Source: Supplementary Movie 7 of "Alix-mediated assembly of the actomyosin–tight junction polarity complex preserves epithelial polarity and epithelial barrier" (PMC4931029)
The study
The authors made mice lacking Alix and compared them with wild-type mice, looking at the choroid plexus and at the ependyma, the ciliated cell layer lining the lateral ventricles of the brain. They used electron microscopy, immunostaining, live imaging and biochemistry.

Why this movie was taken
It is the wild-type control in a pair of movies of ependymal cilia; the other shows Alix knockout tissue. A 200 µm coronal brain slice from a 1-month-old mouse was cut on a vibratome and kept in prewarmed DMEM/F12 medium without phenol red. The lateral wall was filmed live by differential interference contrast (DIC) on a Nikon C1si confocal microscope. There is one grey-scale panel, with no stain or fluorescent marker; grey levels are optical contrast only. The file has 60 frames. Frame interval, total duration and scale are not given, and nothing is labelled in the frames.

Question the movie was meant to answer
How do the cilia of the lateral wall move in wild-type tissue, for comparison with tissue lacking Alix?

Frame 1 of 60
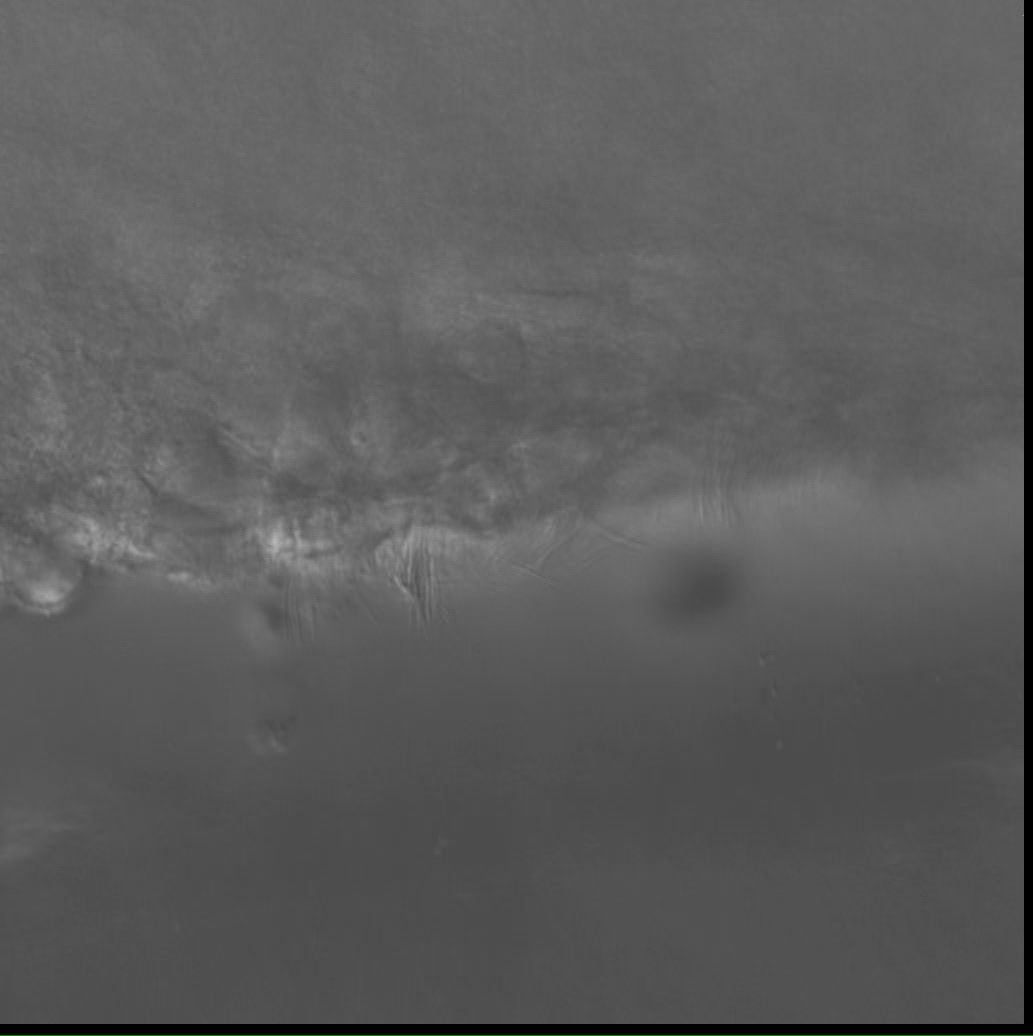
Ependymal cells line the lateral ventricle as a single epithelial layer, and here we see that layer edge-on, with brain tissue on one side and the medium-filled ventricular space, normally holding cerebrospinal fluid, on the other. Each mature ependymal cell carries a tuft of motile cilia on its apical surface. In such cilia, dynein arms slide the microtubule doublets of a 9+2 axoneme against each other, and ATP-driven bending sweeps fluid along the wall. Useful flow also depends on basal bodies that sit at the apical cortex, anchored in actin and microtubules and oriented alike, which in turn requires intact apical polarity and junctions. Alix is a scaffold protein, so the comparison asks whether losing it disturbs this organisation and hence the beat.

This wild-type wall still bears long, slender cilia in discrete tufts that reach into the lumen. Cilia within the most distinct tuft stand nearly parallel, while a few on the neighbouring stretch lean obliquely, probably caught at another beat phase; scanning a fast beat line by line could also multiply or distort such lines. A rounded body bulging from the wall is probably a swollen or damaged cell from slicing. One frame cannot show whether the cilia are beating.

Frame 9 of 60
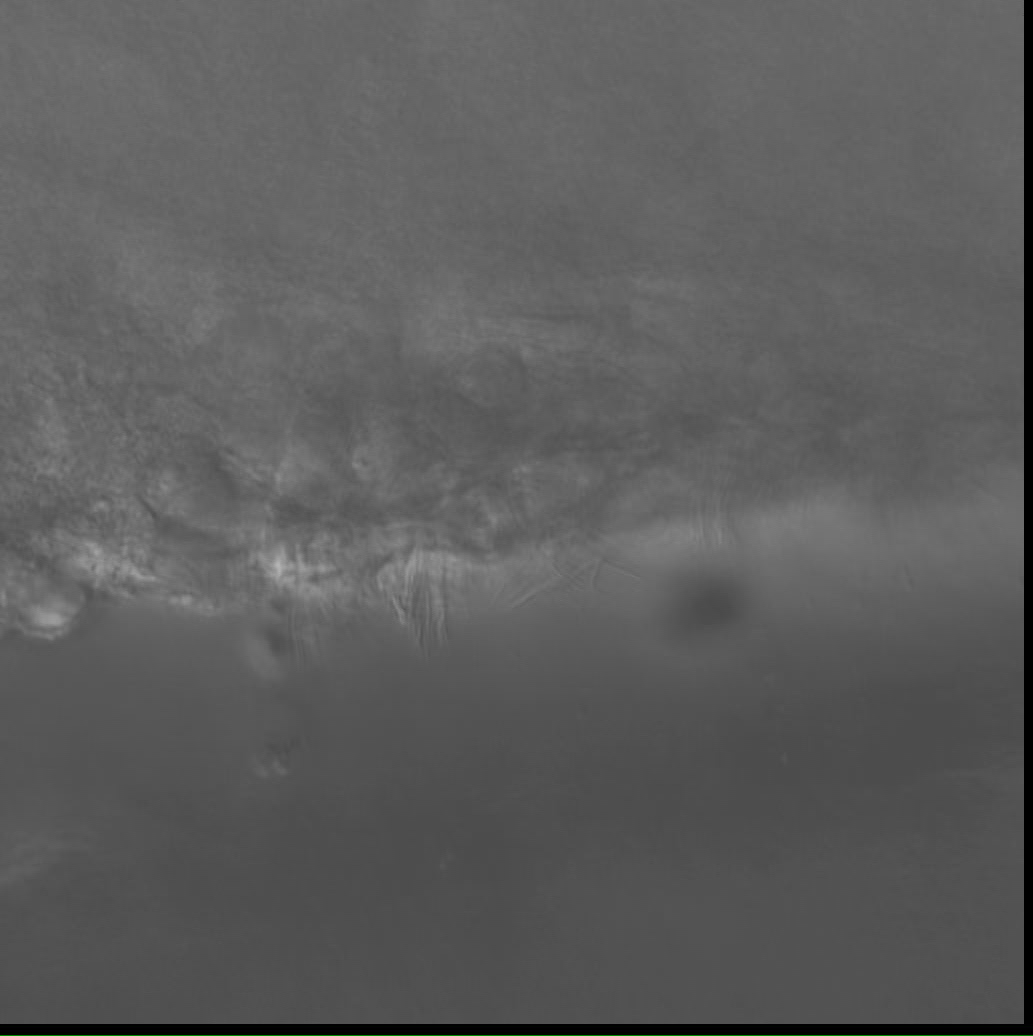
The ependymal cilia are beating: their shafts take up new positions in every frame while the cell bodies beneath them keep their pattern. The neighbouring stretch shows this best. Its shafts sweep along the wall as sets of slanted, curved lines, lean mostly one way through the first few frames, reverse by frame 7 and lean mainly the other way at frame 9, with some crossing. In the most distinct tuft the shafts instead bunch and spread at their tips yet keep pointing into the lumen, so the two groups may be beating in different planes relative to the view.

The whole wall has also slid toward the lumen by about a quarter of the visible shaft length, carrying attached debris with it. That is slice or stage drift and cannot reverse a cilium's lean about its own base. Dynein-driven bending is the likely cause. Wild-type mouse ependymal cilia in other slices beat about 11 times per second [PMC2791093], so these frames probably catch scattered points of many strokes, and frequency and power-stroke direction cannot be read. Small free specks in the lumen come and go, consistent with moving fluid but not showing its direction.

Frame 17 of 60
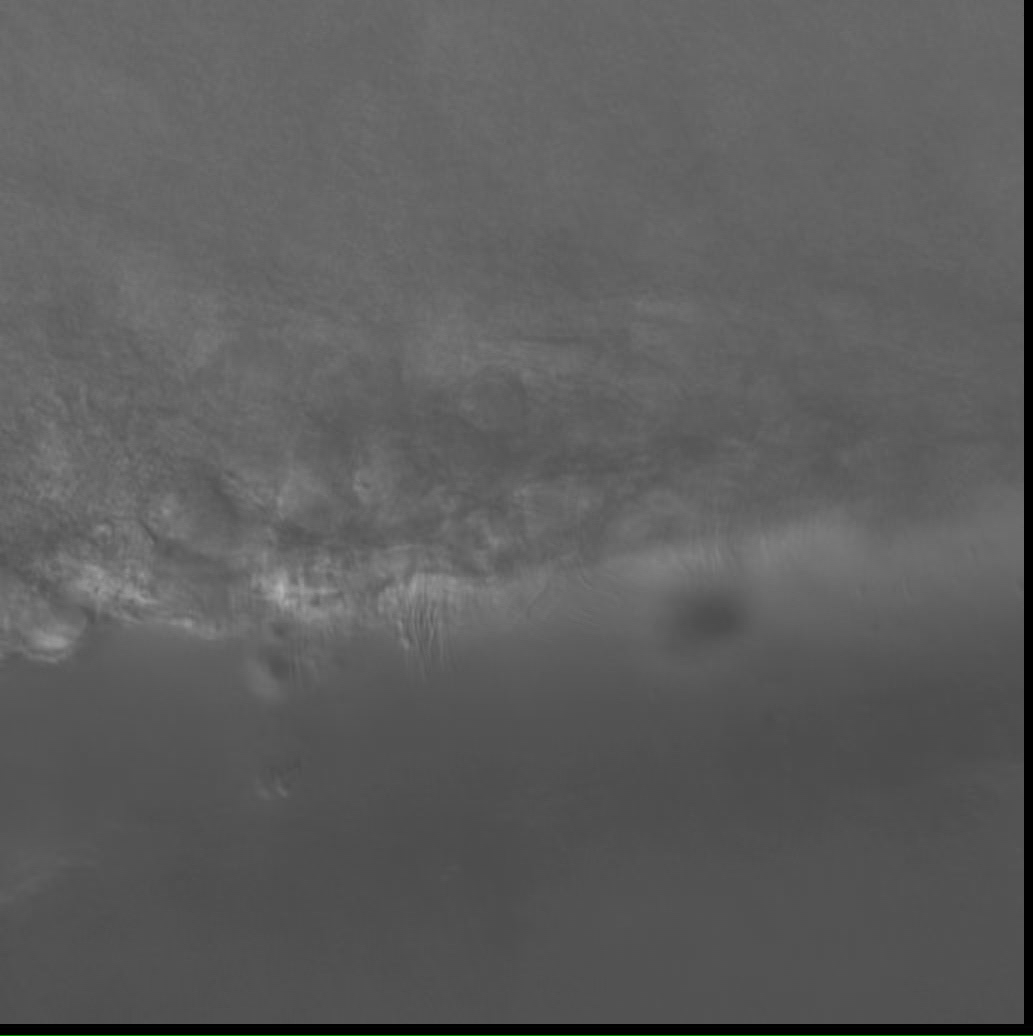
The ependymal cilia keep beating, and the neighbouring stretch now shows how wide the stroke is. Its shafts lean strongly one way at frames 9–10, as a set of parallel lines, and strongly the other way at frames 11–13, as a set of curved ones, then cross and fade. The two leans differ by roughly 100 degrees, within the range of beat angles reported for mouse ventricular cilia elsewhere [PMC5651853]. Parallel arcs could be several cilia of one tuft moving together, or one fast cilium drawn repeatedly by line-by-line scanning, so they do not prove synchrony.

In the most distinct tuft, the free shafts open, cross and close as fine wavy lines. A compact bundle at its edge keeps its place and only changes tilt and bend, so it may be less mobile than the shafts beside it.

The faintness of the neighbouring shafts at frame 17 is only the latest of many changes and is not evidence of loss. Farther along the wall, fine cilia still project from the surface beside the blurred dark body. They hold much the same places from frame to frame and move far less than the tuft, so not every cilium in view beats with a resolved stroke. The cells themselves hold their shape as the slice drifts.

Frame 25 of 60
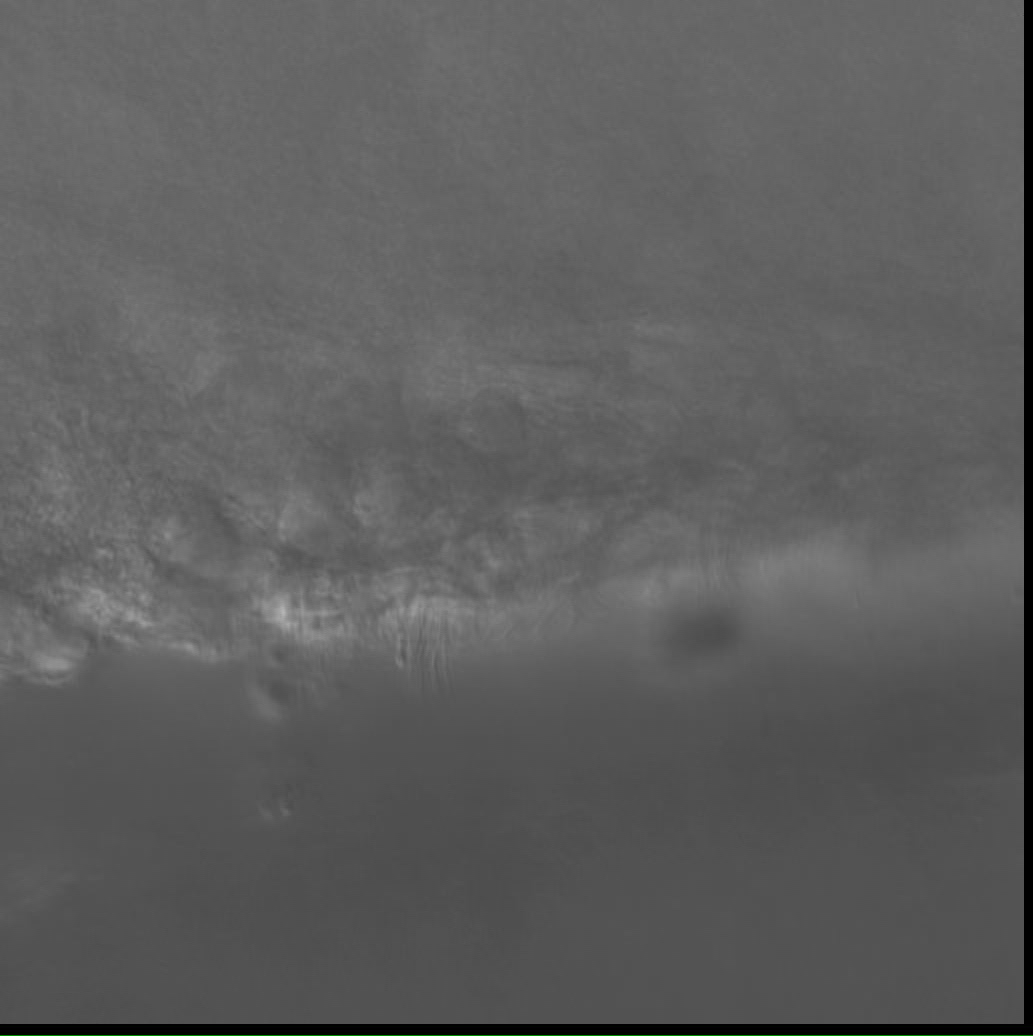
The ependymal cilia are still beating from fixed bases, with no sign of slowing or stopping. On the neighbouring stretch the shafts that had faded are back: they lean one way at frame 18, sweep over into a set of curved parallel lines leaning the other way at frame 19, and keep changing lean through frame 25. Their earlier fading was therefore a matter of beat phase or focus, not loss.

In the most distinct tuft the shafts spread, cross near their tips and regroup, while their roots hold the same place on the apical surface. Motion confined to the shafts fits axonemal bending above firmly anchored basal bodies, although DIC cannot resolve the basal bodies or their orientation here. In other work, ependymal basal bodies need a dense apical actin network to stay attached while the cilia beat [PMC5996024].

The debris hanging off the wall near the tuft keeps its place relative to the cells instead of being carried away, so it is probably tethered and cannot report flow. Sustained motility is clear in two groups of cilia, but coordination and net transport are not.

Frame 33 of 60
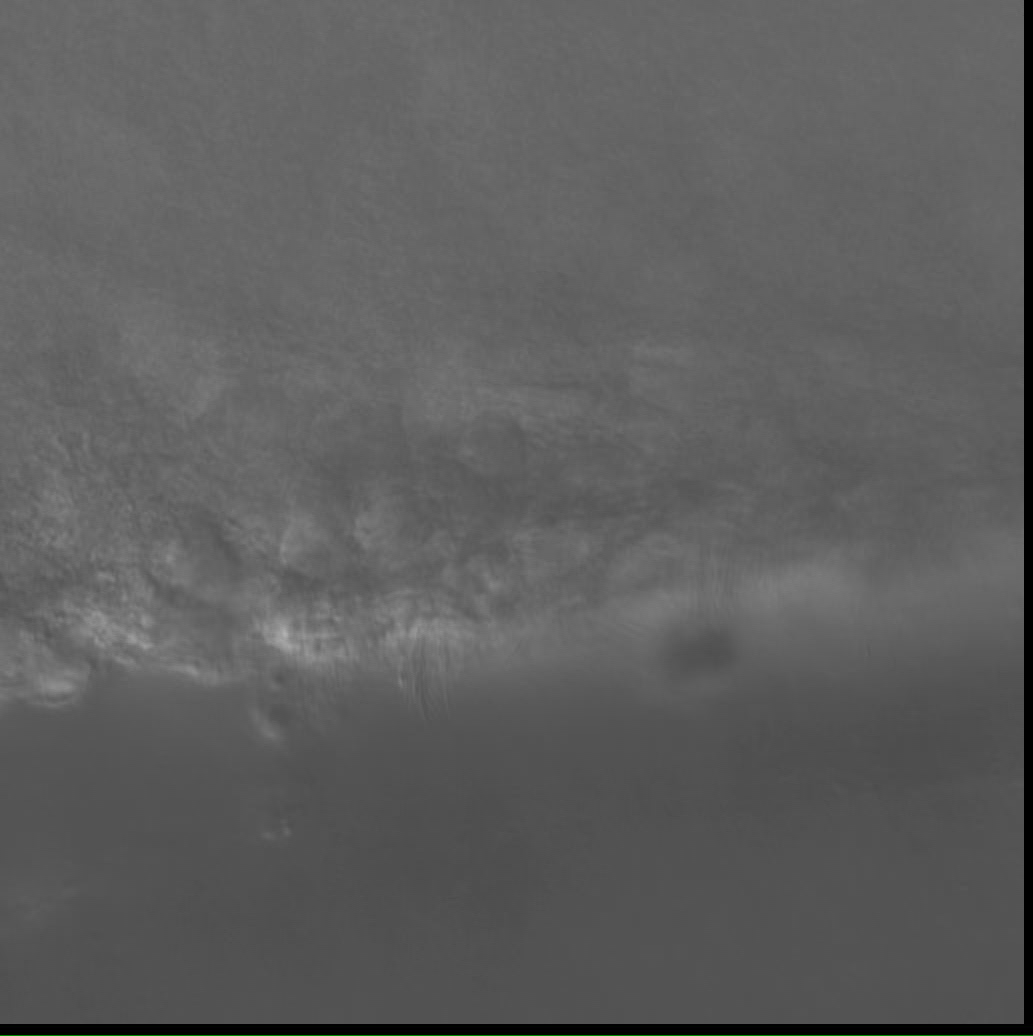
The ependymal cilia are still beating on an otherwise quiet epithelium. In the most distinct tuft the shafts alternate between spread, nearly parallel lines and tighter groupings, and at this moment several curve together toward their tips. Bending along the axoneme would produce such curves, but so could line-by-line scanning of a swinging shaft, so the curve alone does not show the stroke shape. The tuft's shape changes almost completely from one frame to the next without a steady lean to one side.

The neighbouring stretch still shows slanted, curved shafts at frames 28–30 and then becomes faint. This is probably a change of optical section, because the cell outlines have been losing contrast gradually, while the debris next to the wall has become sharper and the debris farther out fainter. The slice seems to be moving in depth as well as drifting toward the lumen.

Beside the blurred dark body, fine parallel cilia remain in nearly the same positions. They are probably cilia of another ependymal cell, but any movement is small beside the tuft's. The cell bodies show no obvious contraction or shedding.

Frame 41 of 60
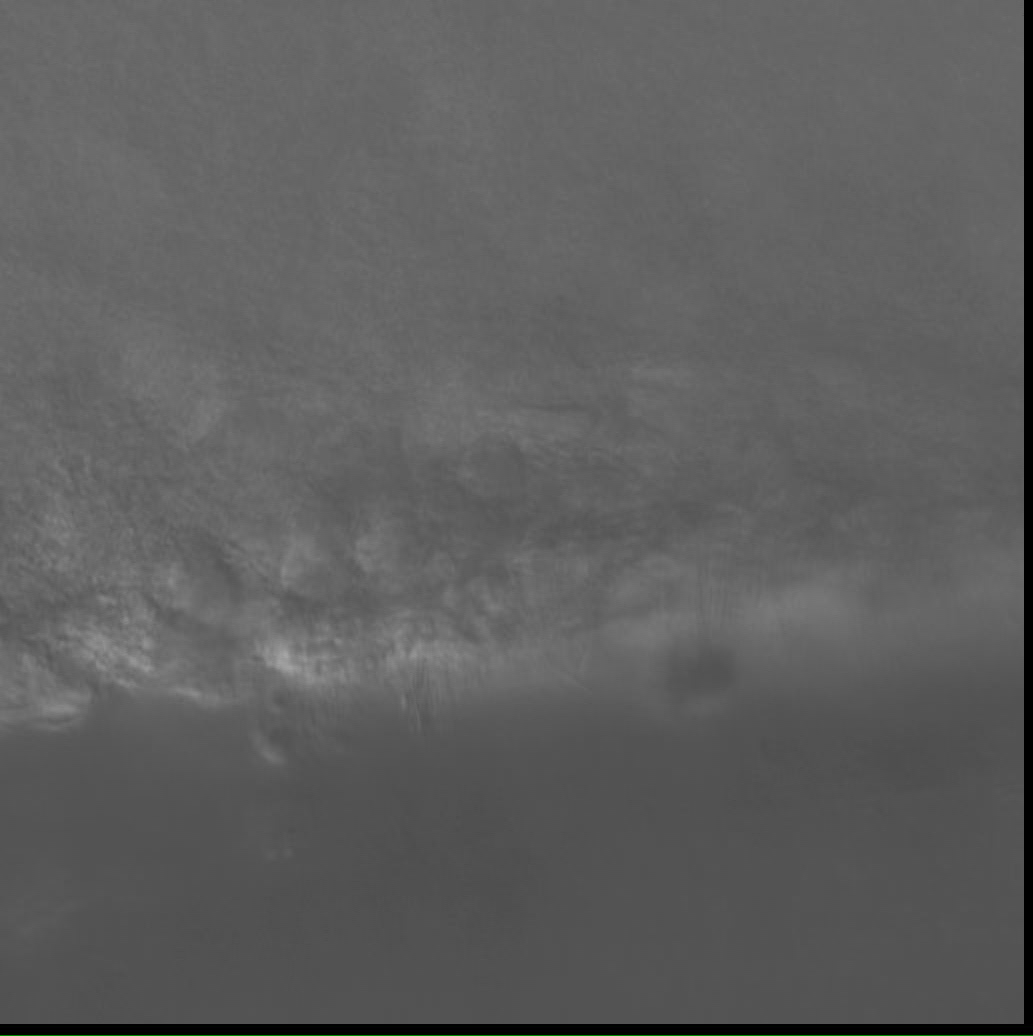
The ependymal cilia are still beating. The tuft curves as a bundle at frames 33–34, opens into spread shafts, curves again at about frame 39 and now appears as short, fine lines. Shapes that come back fit a cyclic dynein-driven stroke, but the returns have no regular spacing: frames close together resemble each other hardly more than frames further apart. The recording therefore probably samples the stroke too sparsely to show its rhythm.

On the neighbouring stretch, oblique cilia are resolved again, leaning one way at frames 39–40 and joined by a long shaft leaning the other way at frame 41. This shows that these cilia too are still moving and that their fading was not loss.

The fine parallel lines beside the blurred body persist with little movement. The epithelium stays in place as the slice drifts on, its outlines a little softer, and coordination between cells remains unresolved.

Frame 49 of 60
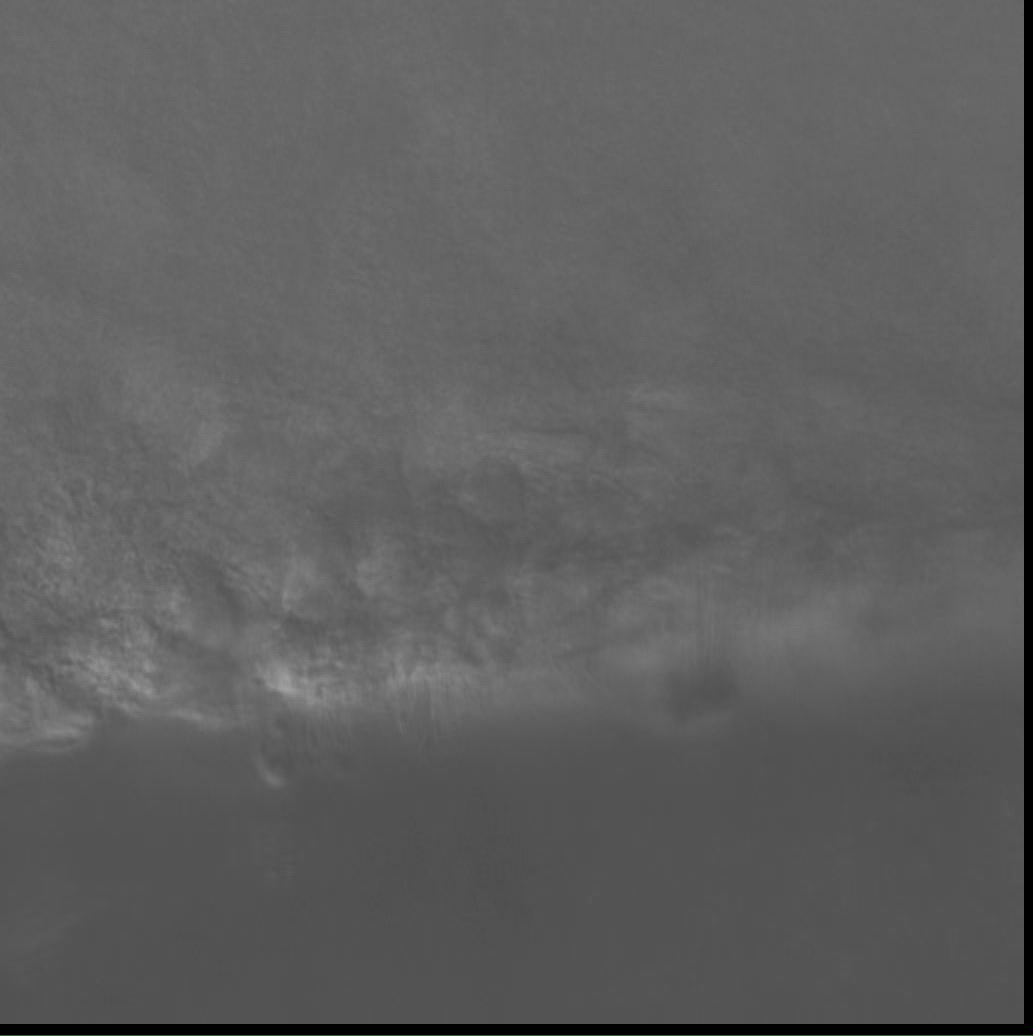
The ependymal cilia keep beating, and the behaviour is unchanged. In the most distinct tuft, shafts from the same stretch of apical surface slant at frame 44, bundle into a curve at frame 45, spread at frame 46, bundle again at frame 48 and end as short, faint lines. Axonemal dynein is therefore probably still supplied with enough ATP for repeated strokes. On the neighbouring stretch, slanted shafts can be followed until about frame 47 and are then hard to resolve.

The tuft's lower contrast should not be read as weakening. The cell outlines have also softened and the outermost debris has almost vanished, yet the debris next to the wall has sharpened into a narrow hook. A plain blur would soften all of these; the mixture suggests that the slice is moving in depth, so that the focal plane is leaving the tuft and entering other structures.

Beside the blurred dark body, the fine parallel lines persist with little change in direction. They could be cilia beating out of focus or largely still ones, so they do not show whether that cell beats in step with the tuft.

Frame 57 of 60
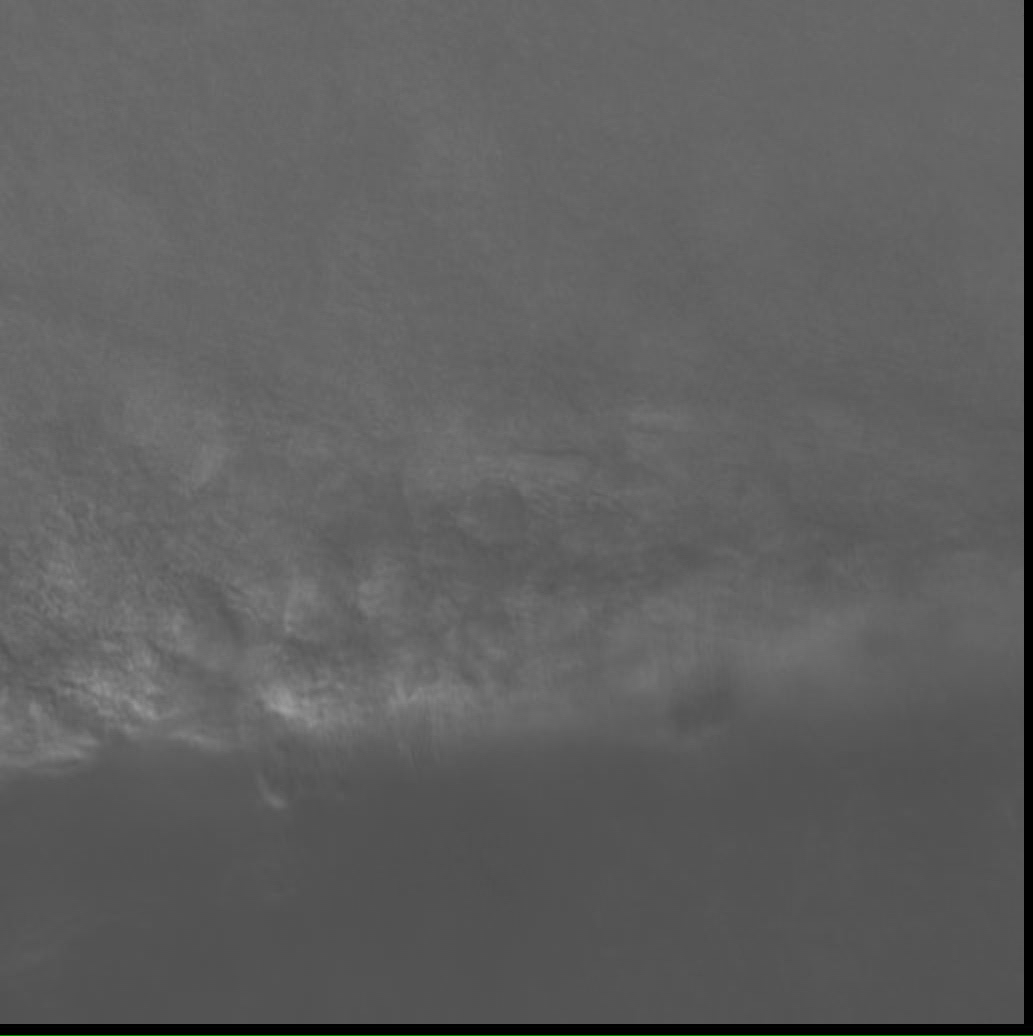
The ependymal cilia show no clear sign of arrest as the recording nears its end, although they are harder to see. In the most distinct tuft the shafts lean to the opposite side at frame 51, straighten, and end as short, soft, slightly slanted lines rooted in the same apical stretch. The tuft's contrast has fallen to about a third of its starting value, yet its shape still changes almost completely between frames while the cell bodies keep their pattern. That fits continued dynein-driven beating seen out of focus.

The cell outlines soften further as the wall slides toward the lumen and the debris next to the wall stays sharp, so a moving focal plane explains the tuft's fading better than weaker beating does. The neighbouring stretch is now too faint to read. The fine lines beside the blurred dark body have also weakened, which leaves open whether those cilia beat or stand still.

The cells remain in place, without visible shedding or contraction. As a control, this wild-type wall shows sustained ciliary motility over anchored bases; beat frequency, shared direction and fluid transport remain unmeasured.

